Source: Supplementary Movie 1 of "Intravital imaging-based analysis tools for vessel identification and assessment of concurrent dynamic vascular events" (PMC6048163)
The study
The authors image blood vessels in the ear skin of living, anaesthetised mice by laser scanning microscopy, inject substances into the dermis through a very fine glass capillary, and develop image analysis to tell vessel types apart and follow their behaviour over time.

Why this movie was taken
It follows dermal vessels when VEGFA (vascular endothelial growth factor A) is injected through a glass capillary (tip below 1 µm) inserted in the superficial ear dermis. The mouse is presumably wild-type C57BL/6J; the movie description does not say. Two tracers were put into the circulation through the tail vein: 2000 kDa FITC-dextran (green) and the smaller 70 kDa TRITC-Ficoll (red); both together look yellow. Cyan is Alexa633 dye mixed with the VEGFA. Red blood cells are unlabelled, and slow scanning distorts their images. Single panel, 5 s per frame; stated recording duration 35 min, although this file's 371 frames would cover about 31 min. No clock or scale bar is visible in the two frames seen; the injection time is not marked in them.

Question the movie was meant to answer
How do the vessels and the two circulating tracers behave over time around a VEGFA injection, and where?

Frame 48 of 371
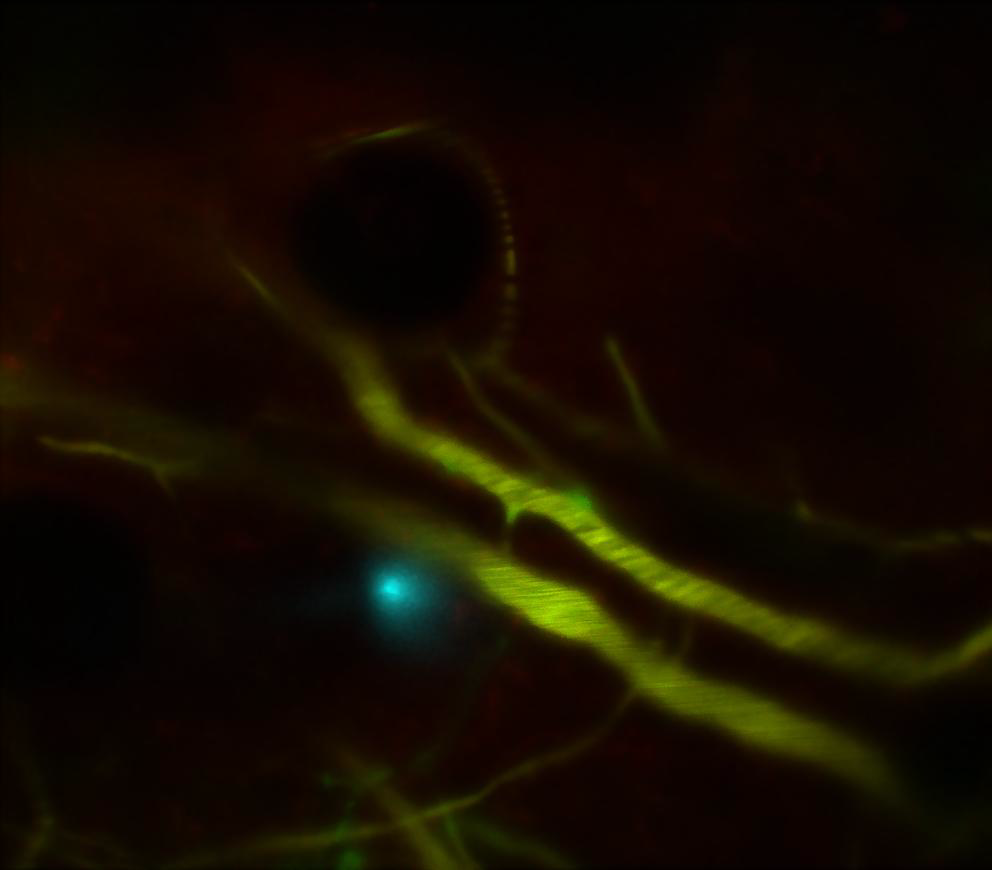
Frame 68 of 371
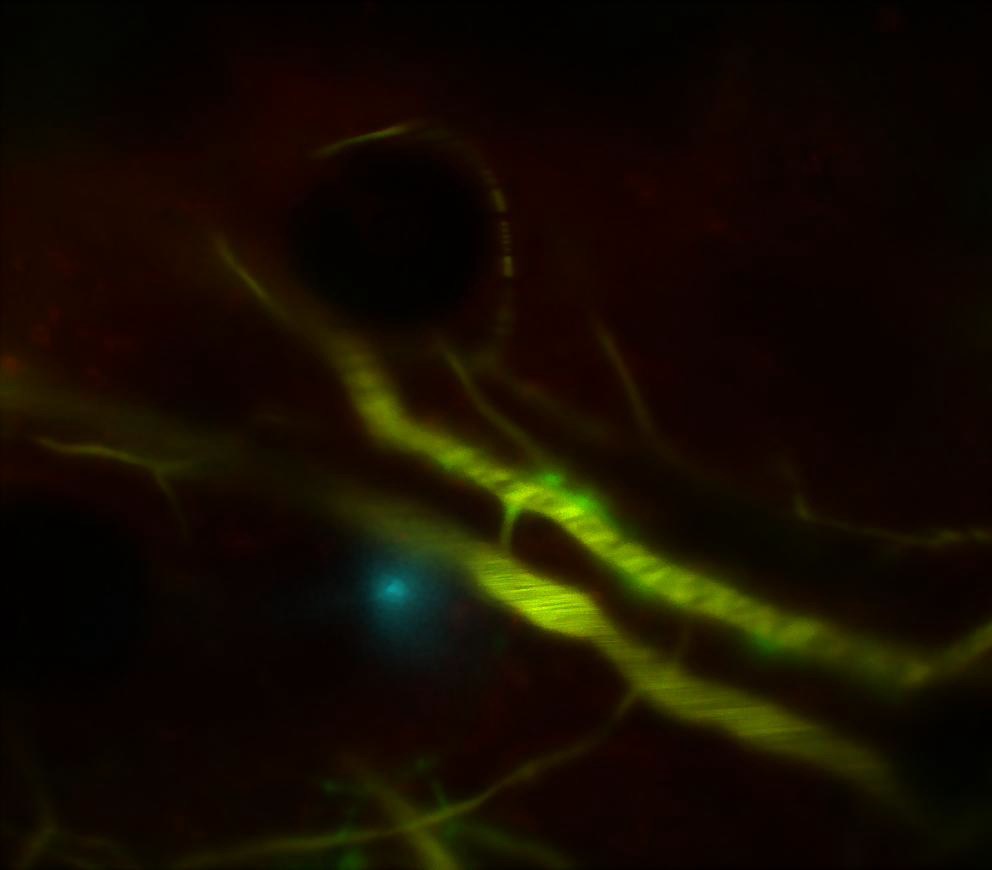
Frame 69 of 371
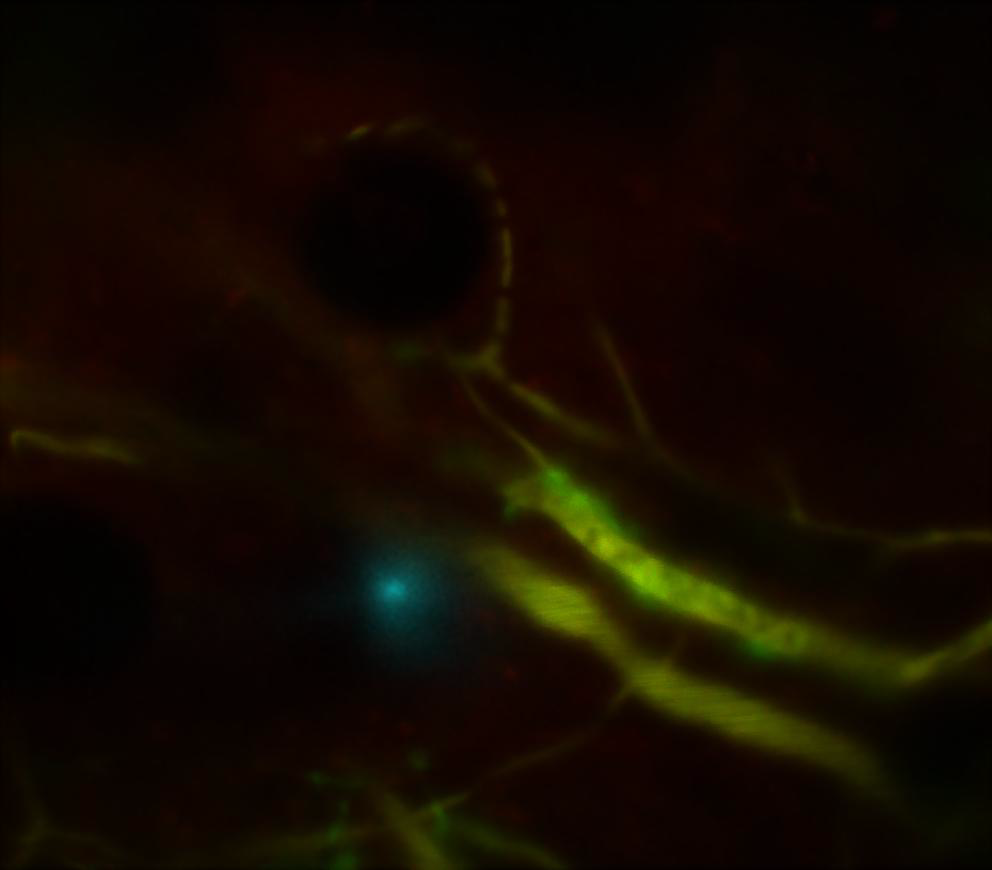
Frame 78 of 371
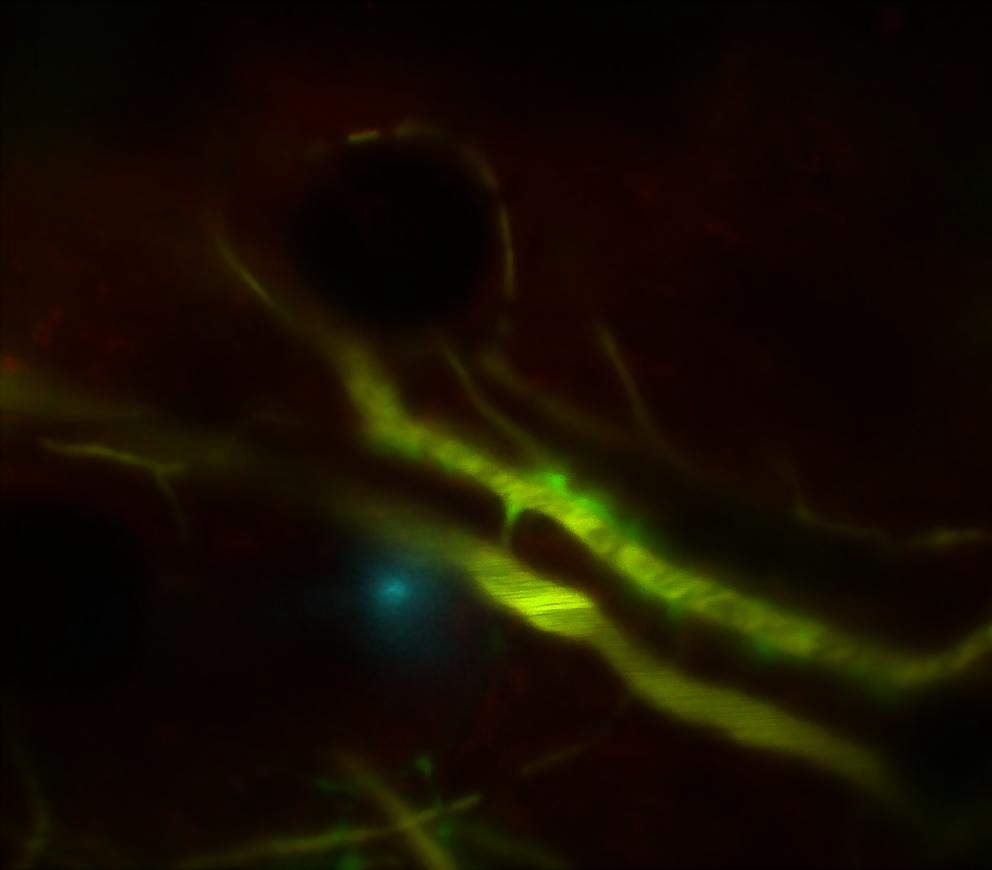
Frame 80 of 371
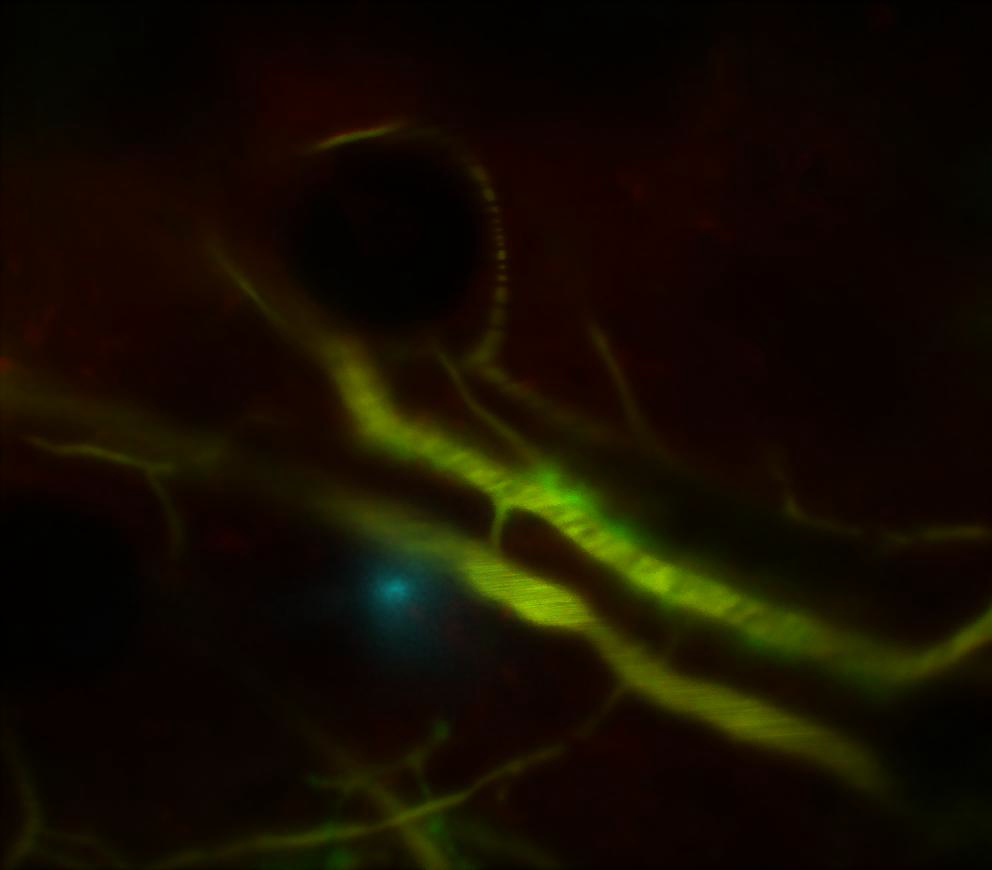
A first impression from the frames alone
The first leak sites may mark where the tip capillary joins the venule, suggesting VEGFA delivery through the lumen. Seen: the first dextran spot lies on the venule wall almost opposite the mouth of the side branch. It appears before or with the visible dye burst, while the notes still record flow in the capillary beside the tip. Patches then multiply mainly at the bend and along the segment leading away from the follicle. The follicle-side segment becomes heavily decorated only around frames 106-138, although it is at a comparable distance from the tip. The nearer wide vessel stays clean. Inference: some VEGFA may have entered the capillary at the tip and been carried into the venule, reaching the wall opposite the junction and then the wall downstream. This would explain a response too early for diffusion from the burst, and the asymmetry along a single vessel. Flow direction is unresolved, and a few faint early dextran marks on the follicle side weaken the case.

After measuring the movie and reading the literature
Blood flow argues against VEGFA delivery through vessel lumen
The first leak spot on the small vein is real and appears about when the drug bursts from the needle, but red-cell streaks read by the authors' own rule indicate that blood runs from that spot towards the side branch, so drug entering through the branch should not have reached it first.

What could not be tested comes first: the scan orientation of this file was not proved, VEGFA itself was not labelled, and no vehicle movie was supplied.

The observation is largely real. A dextran spot appears on the outer wall of the narrow vessel, stepping from noise in frame 28, one to two frames before the large dye burst, without image movement. Blue flickers in and at the pipette from frame 10 leave room for earlier release, but much of that light is inside the pipette, so release is not shown.

The proposal was that VEGFA entered the capillary beside the tip and was carried into the venule, acting at the junction and then downstream. Flow direction decides this. The authors give a rule: in a top-to-bottom scan, red-cell shadows rising to the right mean leftward flow. Shadows rise to the right in 28 of 28 baseline frames on each of three segments, by two methods, and in 62 of 64 later segment-frames. A simulation agrees for six of six speeds. A cruder first measurement disagreed and was rejected because it picked up the vessel walls. Taken at face value, blood runs towards the follicle: the first spot and four of four away-side sites are upstream of the branch mouth, and three of three far follicle sites, downstream, leak heavily last. The reader listed this as a refutation.

Dye offers no help to the proposal. Blue in the branch never exceeds what neighbouring tissue can explain, though dilution could hide entry. A separate bottom vessel brightens at frame 36, before the branch mouth at 41, but already held green.

My own alternative has difficulties. Onset does not follow distance from the tip (rho 0.37 for 11 venule sites, -0.09 for 15), and on the venule it does follow distance from the branch mouth (0.64, p=0.03) and more strongly from the first spot (0.85, which includes itself). Simple diffusion to a uniform wall therefore fails. Unequal sensitivity along the wall, or a pressure effect, must be added, and neither was tested. The paper itself reports discrete leak points, a weak lag-distance relation (R=0.34) and leak-free arterioles, which probably explains the clean wide vessel. Movie 3 also starts with one focal spot, not at an obvious junction.

Verdict: observation partly confirmed; delivery through the lumen not supported, subject to the scan-orientation caveat; the remaining pattern concerns one venule in one movie.

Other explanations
1. Carriage through the tip capillary into the venule, about 7%. For: capillary beside the tip, very early spot, onset ordered by distance from the mouth on the venule (rho 0.64). Against: flow direction; no lumen-specific blue; a bottom vessel leaks at frame 36, before the mouth at 41, although that vessel already had green at baseline (32 grey levels) and its link to the branch is unknown. It needs this movie to be flipped vertically; the branch would then probably flow out of the venule, because its short bands look compressed (pixel size unknown, supportive only).
2. Pressure or stretch from the injection opened a weak site, about 20%. For: one-frame step within 10 s of the burst and no order with tip distance. Against: shift 0.2 px or less; PBS end image shows no leak (Fig. 1b), but its first minutes are not shown.
3. Pre-existing leak or label moving into view, about 8%. Against: flat baseline, stable image, spot persists and grows.
4. Delivery by the other capillary meeting the venule at the spot, about 2%: it comes from the follicle side, flow unmeasured.

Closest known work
PMC6048163 (source, opened): nearest. Same discrete leak points, weak lag-distance relation and leak-free arterioles. What is left is only the site-by-site order against flow in this one movie. 
PMC11638295 (opened by passages): same ear microinjection; counts leakage sites per vessel length; no route from tip to vessel in passages read. It cites Richards 2021 (Cell Reports, 'Intra-vessel heterogeneity establishes enhanced sites of macromolecular leakage downstream of laminin alpha5'), a lead for pre-set leak-prone spots, seen by title only (search a check did not find it; a guessed id was not in the collection). 
PMC4160345 (opened by passages): luminal VEGF-A is ineffective at neural barriers but works in lung, and it cites mesentery and trachea, so luminal action is possible in principle; no dermal microinjection.

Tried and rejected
Scan direction from jerky frames 68-70 and 78-80: inconclusive. First stripe measurement, static vessel image not removed: gave +17.6 and +6.8 degrees for two narrow-vessel segments and -0.8 for the third, opposite or null; rejected as wall-contaminated because static walls run at about +30 degrees, and two later methods with the temporal mean removed agree on '/'. Wide-vessel streaks are also '/' at -3 to -6 degrees, but almost horizontal and fine; direction there not relied on. First onset script ran out of memory. No scale bar, so no micrometre distances are claimed.

